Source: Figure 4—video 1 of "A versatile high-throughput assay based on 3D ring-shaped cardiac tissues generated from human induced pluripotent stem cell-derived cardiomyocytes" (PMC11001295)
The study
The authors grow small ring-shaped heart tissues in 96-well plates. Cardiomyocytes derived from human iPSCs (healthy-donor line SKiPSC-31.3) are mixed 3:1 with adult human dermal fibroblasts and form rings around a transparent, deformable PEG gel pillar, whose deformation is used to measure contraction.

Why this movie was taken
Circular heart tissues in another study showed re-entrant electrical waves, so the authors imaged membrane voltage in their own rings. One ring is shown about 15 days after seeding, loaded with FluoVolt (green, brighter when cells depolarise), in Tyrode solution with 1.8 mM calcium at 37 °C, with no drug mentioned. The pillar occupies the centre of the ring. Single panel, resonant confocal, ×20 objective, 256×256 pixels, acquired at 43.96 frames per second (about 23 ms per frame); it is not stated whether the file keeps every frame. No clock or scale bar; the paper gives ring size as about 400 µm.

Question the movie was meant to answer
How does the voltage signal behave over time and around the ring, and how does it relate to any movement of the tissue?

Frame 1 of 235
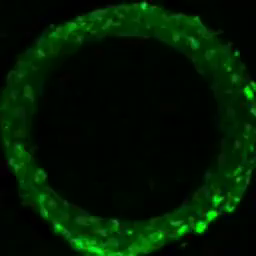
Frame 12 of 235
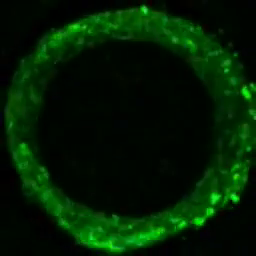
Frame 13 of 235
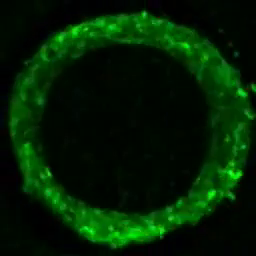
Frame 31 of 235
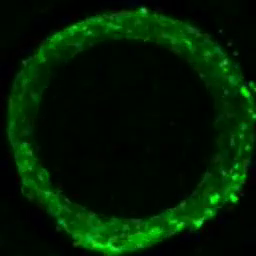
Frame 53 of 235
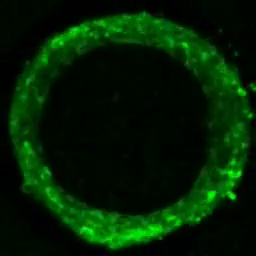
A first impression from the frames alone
Strong first beat, weak slow second beat, then partial recovery: possible post-rest potentiation. Peak narrowing of the centre runs about 15%, 10%, 12%, then 12 to 13% in the later beats, while intervals barely change and the second voltage step is not visibly smaller. The first beat also shows slight inward movement in its onset frame, whereas the second shortens gradually. In cardiac muscle generally, rest can let the sarcoplasmic reticulum fill and recover, so the next beat is strong and the following one depleted. The pause at the end shows that this ring can rest longer than one cycle, and the movie opens in a quiet period of unknown length. If the first beat also followed a pause, one irregular pacemaker could explain both the pause and the beat-strength sequence. This would suggest functional calcium stores in these rings. The link is inference.

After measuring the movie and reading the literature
Strong first heartbeat, weak second, then recovery
In one recording of one small ring of lab-grown human heart tissue, the first beat squeezes hardest, the second about 40% less, and the next four build to a steady middle strength; the authors' own plot shows this without comment, and whether a rest before the first beat caused it is untested.

The beat-strength sequence is real, but it is one sequence in one ring. As the ring contracts, the area of the central pillar falls by 24.2% on the first beat, 15.0% on the second and 19.0% on the third, then 19.4-20.2% on beats four to six. Beat 1 is largest and beat 2 smallest at seven of seven edge settings and in twelve of twelve sectors. Beat 2 also shortens at about half the speed of beat 1. Intervals barely vary, at 34-37 frames, and beat 2 starts from relaxation, so it is not premature. Whole-frame voltage signal in beat 2 is about as large as in the others; a tissue-following measure is smallest there, though contraction alters that measure.

The authors have already plotted this. Figure 4C shows the same six peaks, and the passages read do not comment on them. The plot starts on the first upstroke and stops before the file ends, hiding a closing pause of over 44.9 frames.

The proposed cause is untested. The necessary fact, a long rest before beat 1, is off-camera: 10 quiet frames are seen, against 11-15 before the other beats. No beat follows the closing pause, and no calcium was recorded. Strength does not follow the preceding interval, but the intervals hardly differ.

One new measurement leans towards a rest. During each later quiet period the ring creeps outward toward its opening shape, and it goes slightly further in the closing pause, while the ten opening frames show no creep. That is what a long-rested ring would look like. It is weak evidence: the pause recovers only about a fifth of the difference, hardly more than before beat 2, the opening frames define the reference, and compression may hide small movements. Slow settling after scanning or handling remains the main rival: pillar area drifts by 0.9% at most thresholds, and the voltage signal shortens from 20 to about 16-17 frames.

Zero of seven rings in two other movies show the sequence; their strength varies by under 1%. They never paused, so they do not test the idea.

Post-rest potentiation is known, and has been measured in conditioned human engineered tissue, where one paper says it is usually absent without electrical stimulation. A clear demonstration in unpaced rings would be a modest new case. This is not that demonstration. Footage before frame 1 and after frame 235, then graded pauses with calcium imaging, would decide it.

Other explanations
1. Settling after scanning, handling or dye exposure began (about 28%). For: relaxed pillar area drifts down 0.9% by beat 5 at the main threshold (28342 to 28096; similar at five of six others, absent at the relative 0.5 threshold), and fluorescence half-width falls from 20.0 to 16.3 frames, then 17.0. Against: strength is not monotonic, resting fluorescence does not drift, and the resting offset partly reverses during the closing pause. Time from laser-on to frame 1 is not given.

2. Voltage-dependent trigger, or less synchronous second activation (about 10%). For: beat 2's fluorescence upstroke is widest (0.94 against 0.55-0.85 frames), tissue-band signal is smallest, and one band shows a 0.5-frame gradient. Against: the gradient vanishes with a wider band (0.05 frames), and the signal is mixed with motion.

3. Alternation (about 6%). For: strong-weak-stronger at the start. Against: 0 further alternation in beats 3-6.

4. Measurement, focus or splice artefact (about 3%). Against: 7 of 7 thresholds, 12 of 12 sectors and the authors' analysis agree; resting sharpness is stable, 0.29-0.31.

5. Premature second beat (about 2%). Against: interval 35.5 frames and relaxation first.

Remainder: other causes.

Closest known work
PMC11001295 (source, opened): Figure 4C plots the same sequence; not discussed.

PMC10523579 (nearest, opened): human iPSC heart tissue on Biowire, paced. Post-rest potentiation 18-fold in wild type, 1.7-fold in R403Q; said to be usually absent without electrical stimulation. Same: stronger beat after rest in human engineered tissue. Differs: imposed rest, conditioned tissue. Left as new, if proven: potentiation in unpaced 15-day rings, with a second-beat dip that the passages read do not describe.

PMC4418605 (opened): zebrafish ventricular slices, first beat 169% and 198% after 5 s and 10 s pauses, linked to sarcoplasmic reticulum calcium. Differs: species and controlled long pauses.

PMC8877418, PMC8120210, PMC6894319, PMC5603111 (opened): keyword look-ups gave no post-rest result of their own; PMC8877418 lists a reference on post-rest behaviour in failing human myocardium.

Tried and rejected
- Premature second beat: rejected by intervals and relaxation.
- Edge-threshold artefact: rejected, 7 of 7 agree.
- Local weakness: rejected, 12 of 12 sectors agree.
- Slow wave in beat 2: not robust to the measuring band.
- Long opening rest visible directly: not found (10 frames). Indirect sign only: opening state is more relaxed and does not creep.
- Strength against interval: no relation (r = 0.20, n = 5; r = -0.05, n = 19); too little interval spread to count against the idea.
- Frame resampling: dropped-frame patterns fit the motion better than even spacing, but the best ratio is 1.535, not the 1.465 expected for 44 to 30 fps; Fig. 4C peak times imply about 33 ms per file frame. Likely, not proven.

